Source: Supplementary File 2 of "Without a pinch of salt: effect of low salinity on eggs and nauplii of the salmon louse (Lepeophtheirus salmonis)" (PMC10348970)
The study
The authors expose egg strings and newly hatched larvae of the salmon louse, a parasitic copepod of Atlantic salmon, to freshwater or brackish water and examine hatching, egg shape, gene expression, and larval condition and molting. Freshwater is used in aquaculture as a treatment against lice.

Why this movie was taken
It is part of the tests on hatched larvae. Animals are nauplius I, the first larval stage, of the laboratory strain LsGulen, hatched in full seawater at about 9 °C. By the methods, 10-20 animals were pipetted into the removed lid of a 1.5-ml reaction tube, the seawater was drawn off until they lay dry, and 150 µl freshwater was added as quickly as possible. Filmed under a stereo microscope with an attached digital camera; no stain or fluorescent marker. Single view, no seawater control alongside; the rings and the figure 8 in the first frame belong to the lid. The magnification differs between the first and last frames. No clock or scale bar is visible in those frames; frame interval and scale are not stated.

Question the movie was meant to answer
How do nauplius I larvae respond to freshwater, in movement and in body form, and over what time?

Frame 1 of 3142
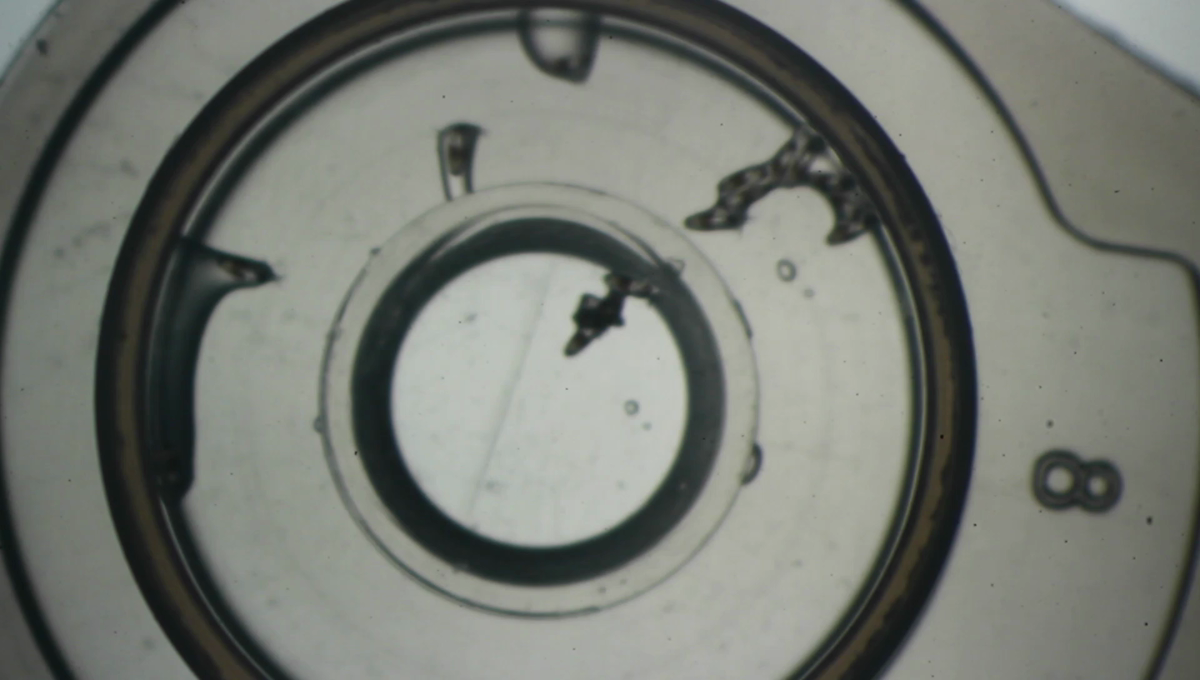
The animals are nauplius I salmon lice, free-living larvae just out of the egg string. At this stage a louse is a small oval body in a thin, flexible cuticle that lives on maternal yolk and does not feed. It swims in bursts by beating three pairs of appendages (antennules, antennae and mandibles), and must molt to nauplius II and then to the infective copepodid. In seawater its body fluids are probably close to the medium in osmotic concentration, so little water has to be moved. Freshwater abruptly reverses that balance: water should enter and salts leak out through the cuticle faster than so small a body can correct. The test is whether swimming fails and the body swells, and how soon.

For now the larvae appear to be in the drained state, before the freshwater is added. Several dark, elongated bodies lie stuck together in clumps near the outer wall and over the central disc, and single ones sit in tapering remnants of liquid, held by surface tension rather than swimming. Any liquid clinging to them is probably residual seawater, so osmotic stress should be slight so far. One still frame cannot show whether their limbs are beating, and individual body outlines are too obscured by these films to serve as a good shape baseline.

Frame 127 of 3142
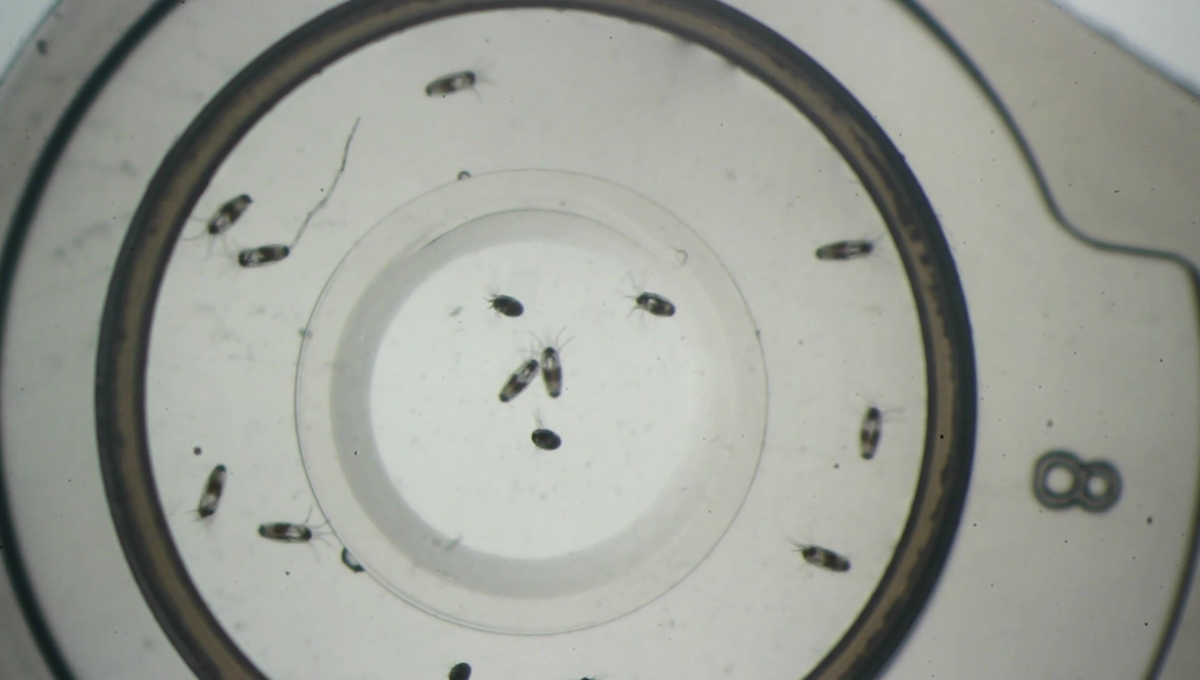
The nauplii have just met freshwater, and the osmotic challenge starts here. The larvae stayed stuck in their films until the pipette arrived. The added water then broke the surface tension holding them and scattered the clumps into about 15 separate bodies, confirming that the first frame showed the drained state. With so little seawater left behind, the medium is probably close to fresh, so water should already be entering across the thin cuticle and salts leaking out.

No general swelling is visible yet: most bodies are still slim, roughly two and a half times as long as wide, with dark patches around a pale middle, and many hold their limbs spread from the front. These give the first usable shape baseline. A few bodies look shorter and darker; they may be tilted toward the viewer, incompletely hatched or early responders. The larvae changed position after release, but pipetting currents could account for this, so active swimming is not yet established.

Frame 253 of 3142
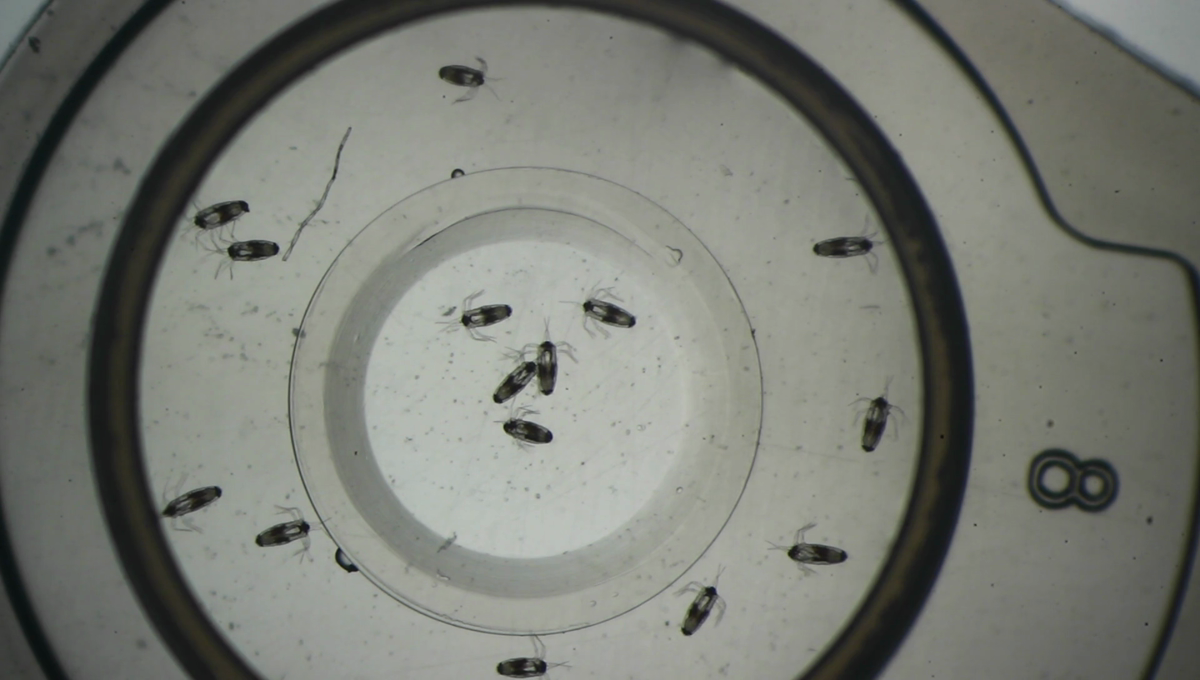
The nauplii are now settling in the freshwater and, apart from turns, staying where they land, so effective swimming seems to be already suppressed. The two larvae nearest the lower edge shifted the same way early on and then nearly stopped, which fits a dying pipetting current better than swimming. Limb movement has not ceased, however. In several larvae the limbs sweep gradually from a forward fan into a backward-curved posture, and the disc larva nearest the lid ring later makes one clear stroke: limbs on both sides swing forward, then back again, as its body turns by nearly 10 degrees. The muscles can therefore still work, but the strokes are too isolated to carry the animal. Salt loss and dilution of the body fluids could be impairing nerve and muscle, although the drying and handling could also do this, and there is no seawater control.

The short, dark bodies noted earlier were tilted: they lengthened into ordinary nauplius outlines as they came to lie flat, which argues against incomplete hatching or early swelling. All 15 visible larvae remain slim and intact. Their clearer margins and limbs come largely from sharper focus, so water entry has not yet visibly changed body form.

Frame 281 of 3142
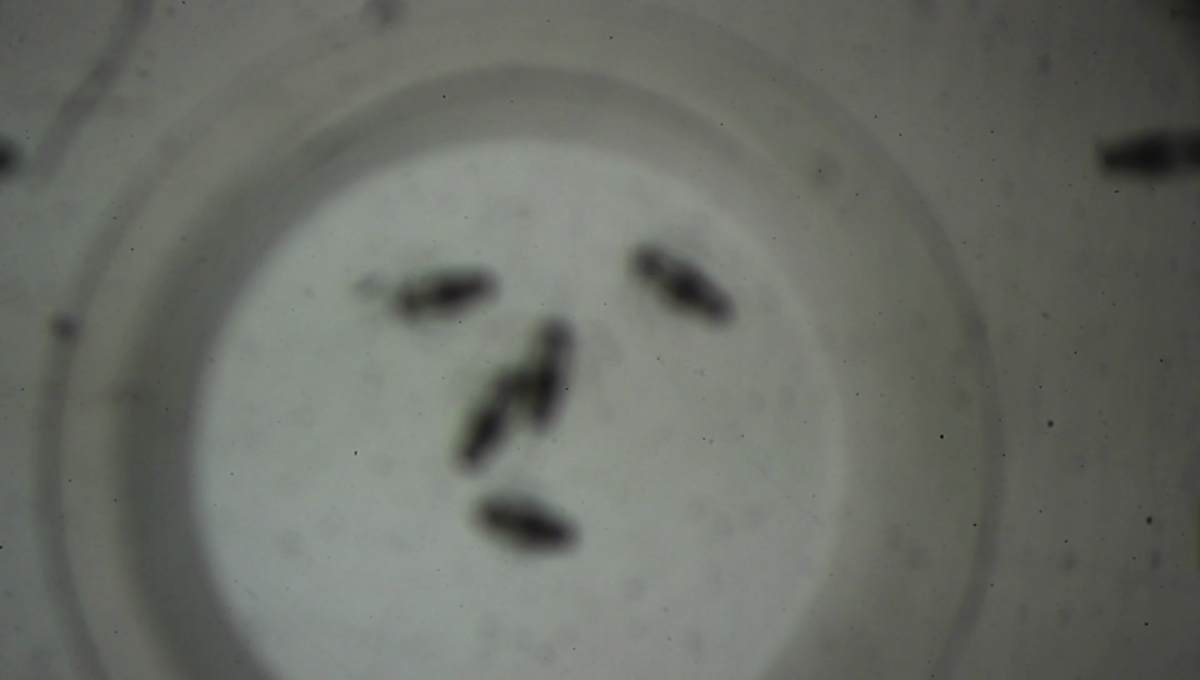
The nauplii are still holding station in freshwater, turning but making no swimming bursts, so the locomotor failure suggested earlier persists over this short interval. The five larvae over the central disc keep nearly the same places relative to one another and to the lid. The one nearest the lid ring nevertheless turns by about 13 degrees, most of it abruptly, while its neighbours hold their headings. Such a sudden, solitary turn fits an isolated limb stroke better than slow water movement, although its limbs are too blurred to show one. Two larvae near the outer wall turned by a similar amount, more gradually, without travelling; for these, weak strokes and residual flow cannot be separated.

The bodies have not swollen. The operator is zooming in: the larvae and the lid's ring both about double in apparent size, and body length to ring diameter stays about the same. Loss of focus accounts for the thickened outlines and faded limbs, which are therefore not evidence of limb retraction or paralysis. Water is presumably still entering, but any gain remains too small to detect here.

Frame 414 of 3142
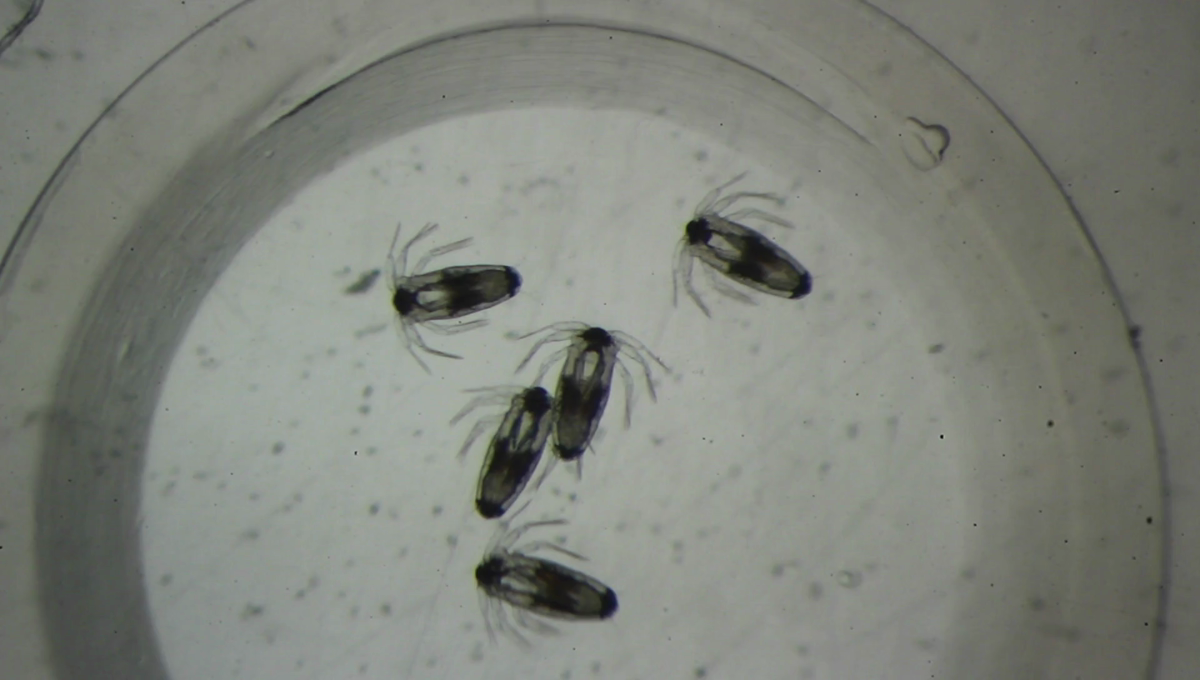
The nauplii can still move their appendages in freshwater but get almost no travel out of it, which sharpens the earlier reading of a locomotor failure. In the front member of the two larvae lying side by side, a limb held straight ahead of the head is swept to the side within a few frames. Its neighbour's forward-pointing limb then swings round to the side more slowly. Both larvae are in sharp focus, so these are real limb movements, and neither is followed by a return stroke. The larva nearest the lid ring twice jerks forward, by about a tenth of its length and then half as much, turning 2-3 degrees while the others stay put; an isolated stroke is the likely cause. Most limbs otherwise stay spread in nearly fixed postures, so the muscles seem neither fully paralysed nor driven in the coordinated beats needed for swimming.

With focus restored, the limbs are clearly intact. The bodies remain roughly two and a half times as long as wide, and body length still scales with the lid ring as the zoom increases. Narrow pale margins now separate the dark interior from the cuticle, but without an equally sharp earlier view they cannot be called water accumulation.

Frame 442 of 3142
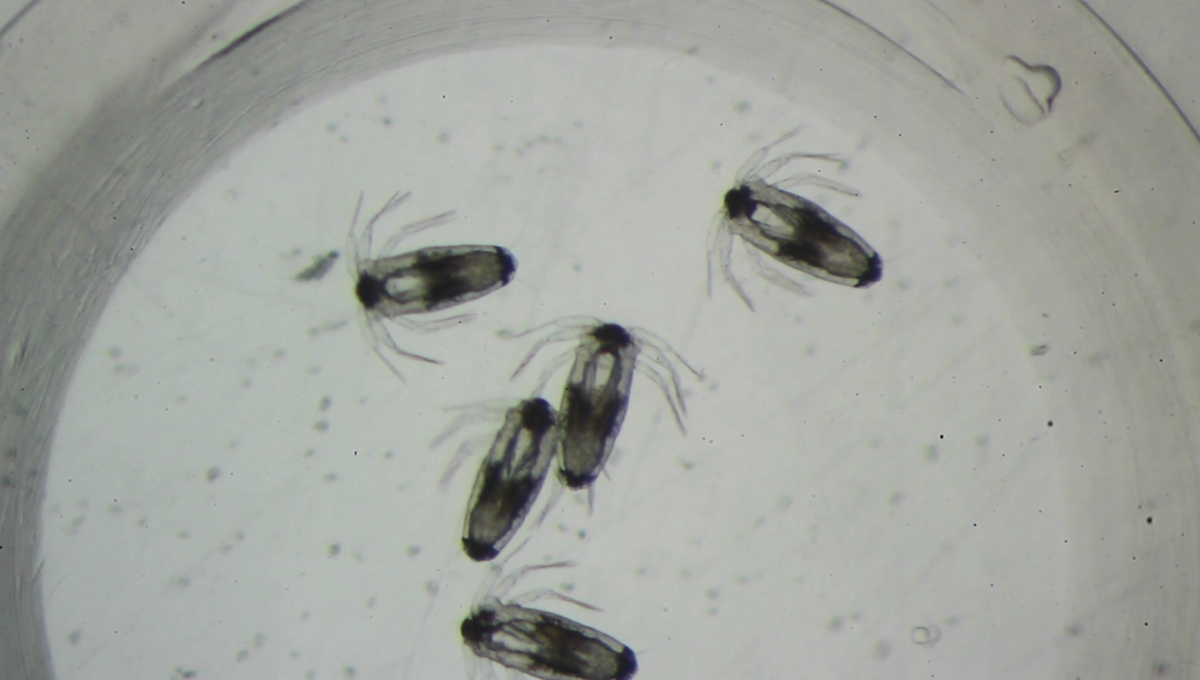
The nauplii show no swimming and no clear limb strokes over this short interval, so the locomotor failure persists. The five over the central disc keep their spacing and headings once the zoom is allowed for, and most hold their appendages at almost the same angles. The limb movements seen just before were real but scattered, and a pause of this length fits occasional strokes rather than a steady beat. The limbs of one larva in the touching pair are blurred while its neighbour's stay sharp. They may simply lie at another depth, but slight trembling cannot be excluded.

Body form is also holding. Length and width grow roughly in step with the distances between larvae, so no swelling is detectable. The brighter view shows the pale margins around the darker interior, probably yolk and pigmented tissue, more clearly, but does not show that they have widened. Impaired nerve and muscle function could thus precede visible swelling, although handling damage remains possible.

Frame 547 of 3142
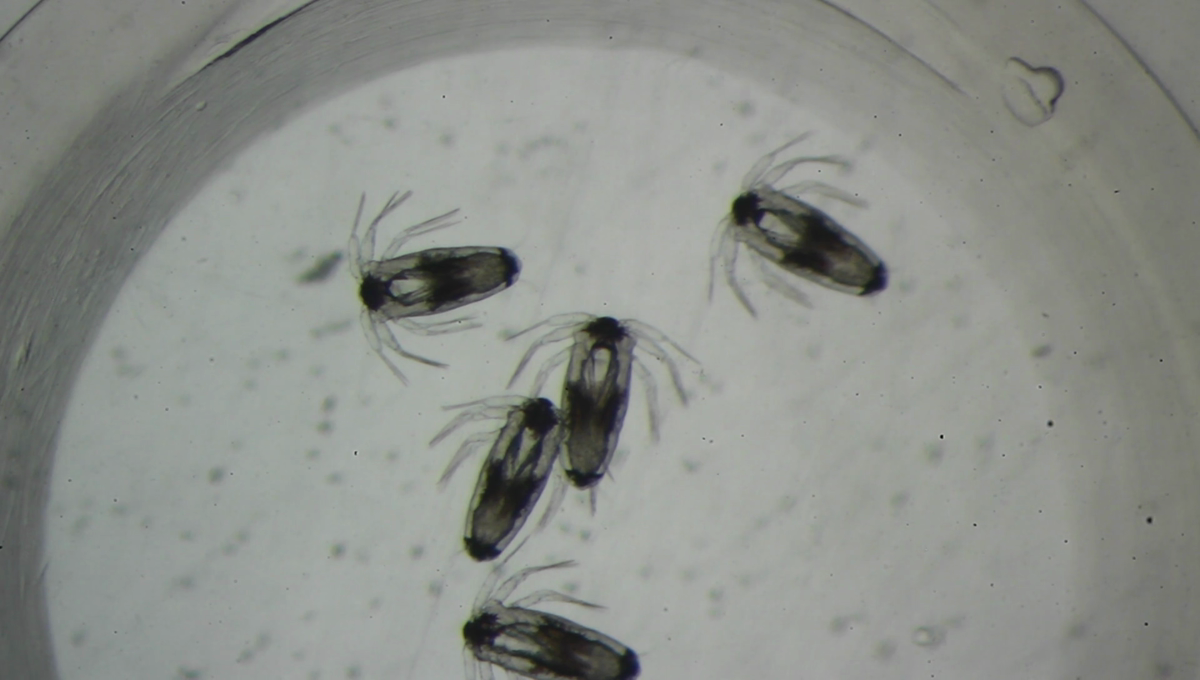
The nauplii remain unable to swim, but at least one can still move a limb in freshwater. In the front member of the touching pair, the rearmost appendage on its free side swings toward the body early in the interval and stays there, while the body and neighbouring limbs barely change. This looks like a small, isolated muscle movement without the recovery stroke that repeated beating requires. Later, the same larva pivots by a few degrees without travelling. Either a feeble stroke or slow water movement could turn it.

Its partner's blurred limbs are now distinct and spread, so they are intact, though a focus change or an end to trembling could equally explain this. The other larvae shift only slightly and hold their limb postures. Their bodies remain slim: in the two that can be measured, width gains only 1-3 percent relative to length, too little to separate firmly from tilt and focus. Coordination of the limb beat thus appears to fail before body form clearly changes, although handling injury is still not excluded.

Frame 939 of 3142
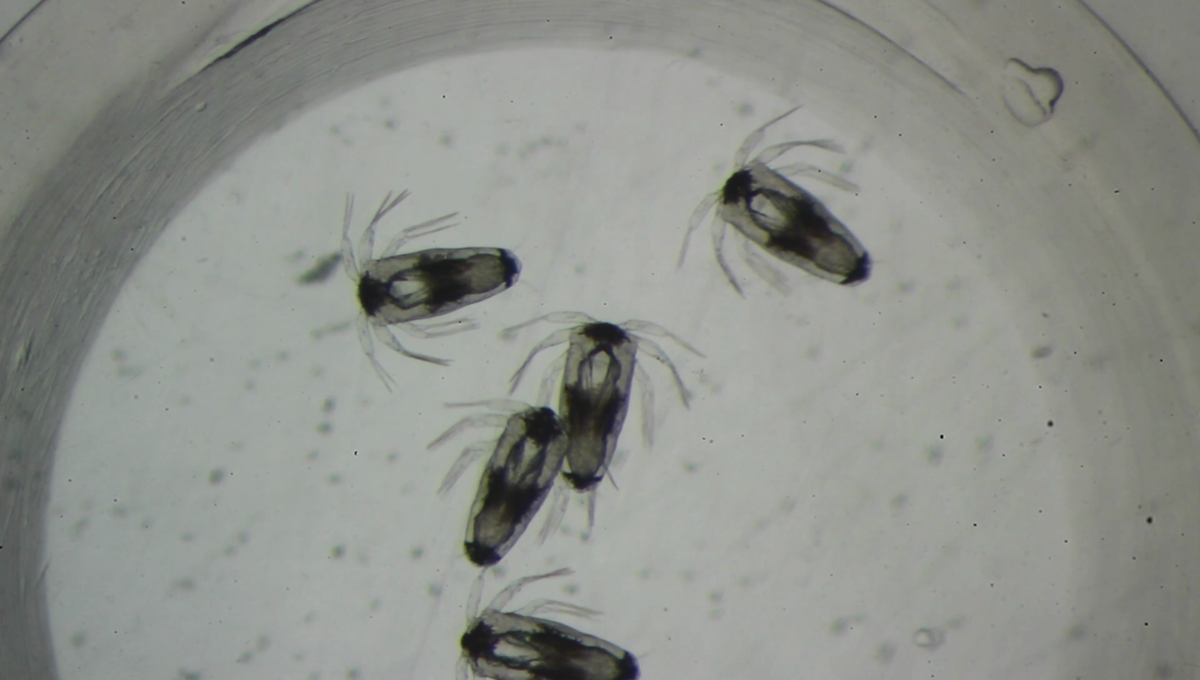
The nauplii are now swelling, the first clear change in body form attributable to freshwater. Debris and lid marks hold their size and place, so zoom is not the cause. The bodies broaden steadily at nearly constant length, and almost only in the front half. In the larva alone to the side of the touching pair, the head end widens by about a tenth while the rear half keeps its width, and in others the tapered head end becomes square-shouldered. The pale zone between the dark interior and the cuticle widens, and some limb bases look thicker. A tilt could broaden one larva, but hardly several together.

Water is probably entering the body cavity by osmosis faster than the larvae can expel it, pressing the flexible cuticle outward and filling the limb bases connected to that cavity. The front half may swell because its cuticle yields more, or because it holds more free fluid around the gut. The pale margins, left undecided earlier, now probably include accumulated fluid.

Early in the interval the larva nearest the lid ring swings a rear limb forward and back, jerking by a fraction of a body length and turning a few degrees. After this single complete stroke its limbs stay almost fixed, like those of the others, and it only drifts. Visible swelling thus follows the loss of swimming and accompanies the end of even isolated strokes, although handling injury could still contribute.

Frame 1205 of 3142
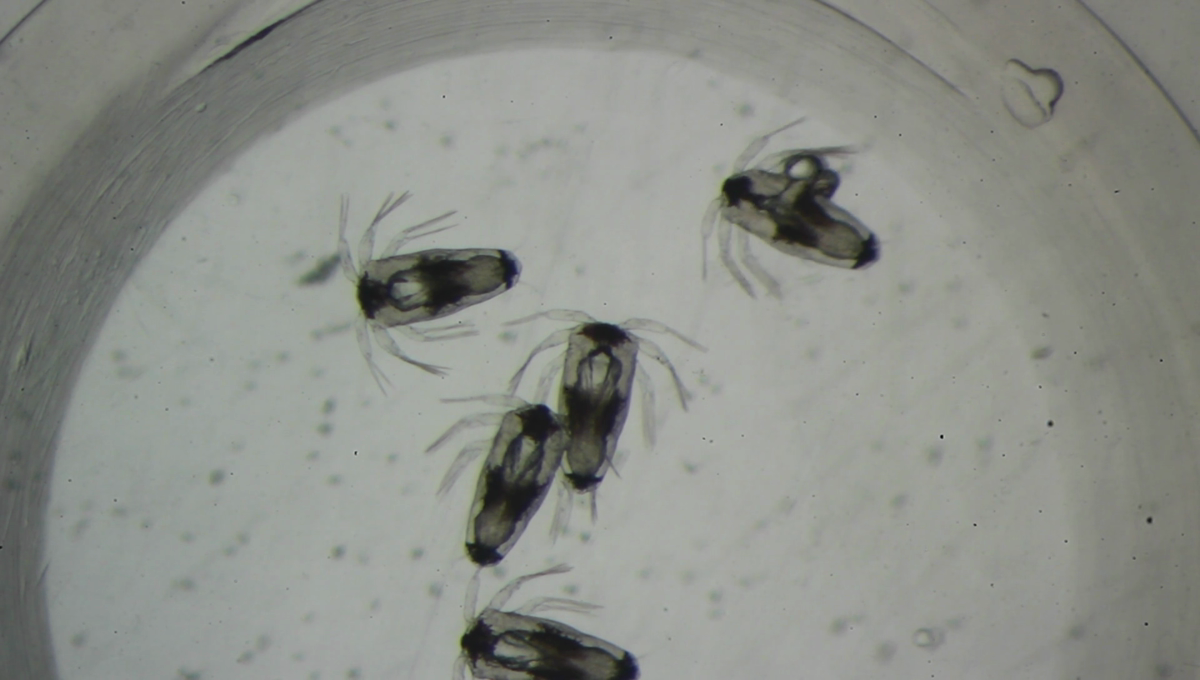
One nauplius has burst, taking the freshwater response from swelling to loss of body integrity. The larva nearest the lid ring broadens only slowly, by a further 2 percent or so, until late in the interval. Its flank then abruptly gives way behind the limb bases, within the front half that had widened most. Dark tissue and a rounded, clear-centred body bulge out, while the pale central area loses its former shape and the front half looks narrower and bent. The rear end swings slightly toward the torn side, probably as recoil.

Osmotic water entry probably raised internal pressure until the cuticle failed at a weak spot, and the released pressure drove out gut or yolk tissue. The clear body could be a lipid droplet or a fluid-filled loop of gut. Molting is unlikely, since the tear is lateral and internal contents emerge, and no tool touches the larva.

The other four stay intact with limbs still. They are not stable, though: the head end of the lone larva widens by about another 6 percent at unchanged length, so water is still entering. Larvae evidently differ in how long they hold. The burst strengthens the osmotic explanation for the earlier swelling.

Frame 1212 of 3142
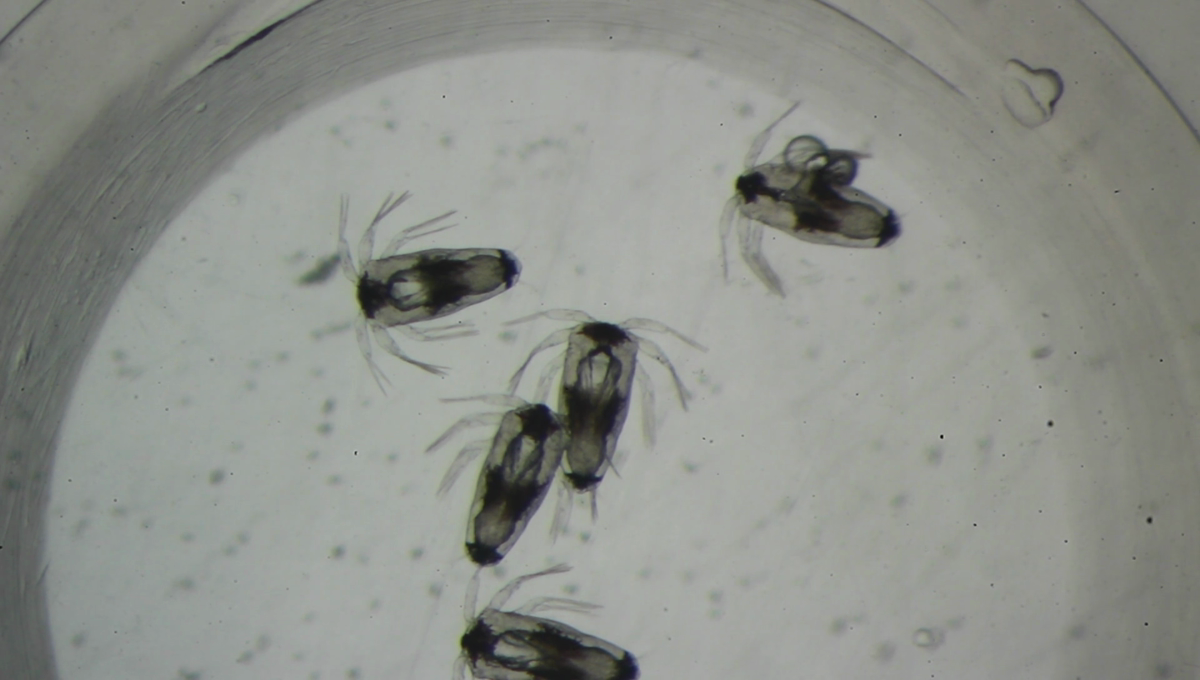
The burst nauplius is still losing its contents, and the material emerging from its flank is ballooning in freshwater. Over only a few frames the clear, rounded body grows visibly. The smaller, darker mass beside it also rounds up and clears, so two thin-walled vesicles now sit over the tear. These are probably pockets of gut wall or other tissue, inflated by fluid forced out of the pressurised body and by water drawn in osmotically. A lipid droplet, which I suggested earlier, now looks less likely, because it should not expand this way.

The larva also shifts by roughly an eighth of its length and turns slightly, its rear moving toward the torn side. Two limbs on the intact side come to overlap. Release of pressure and a passive roll could explain both, so this is not evidence of swimming.

The other four larvae hold their posture and swollen outlines, which rules out a shared current and ties the motion to the rupture.

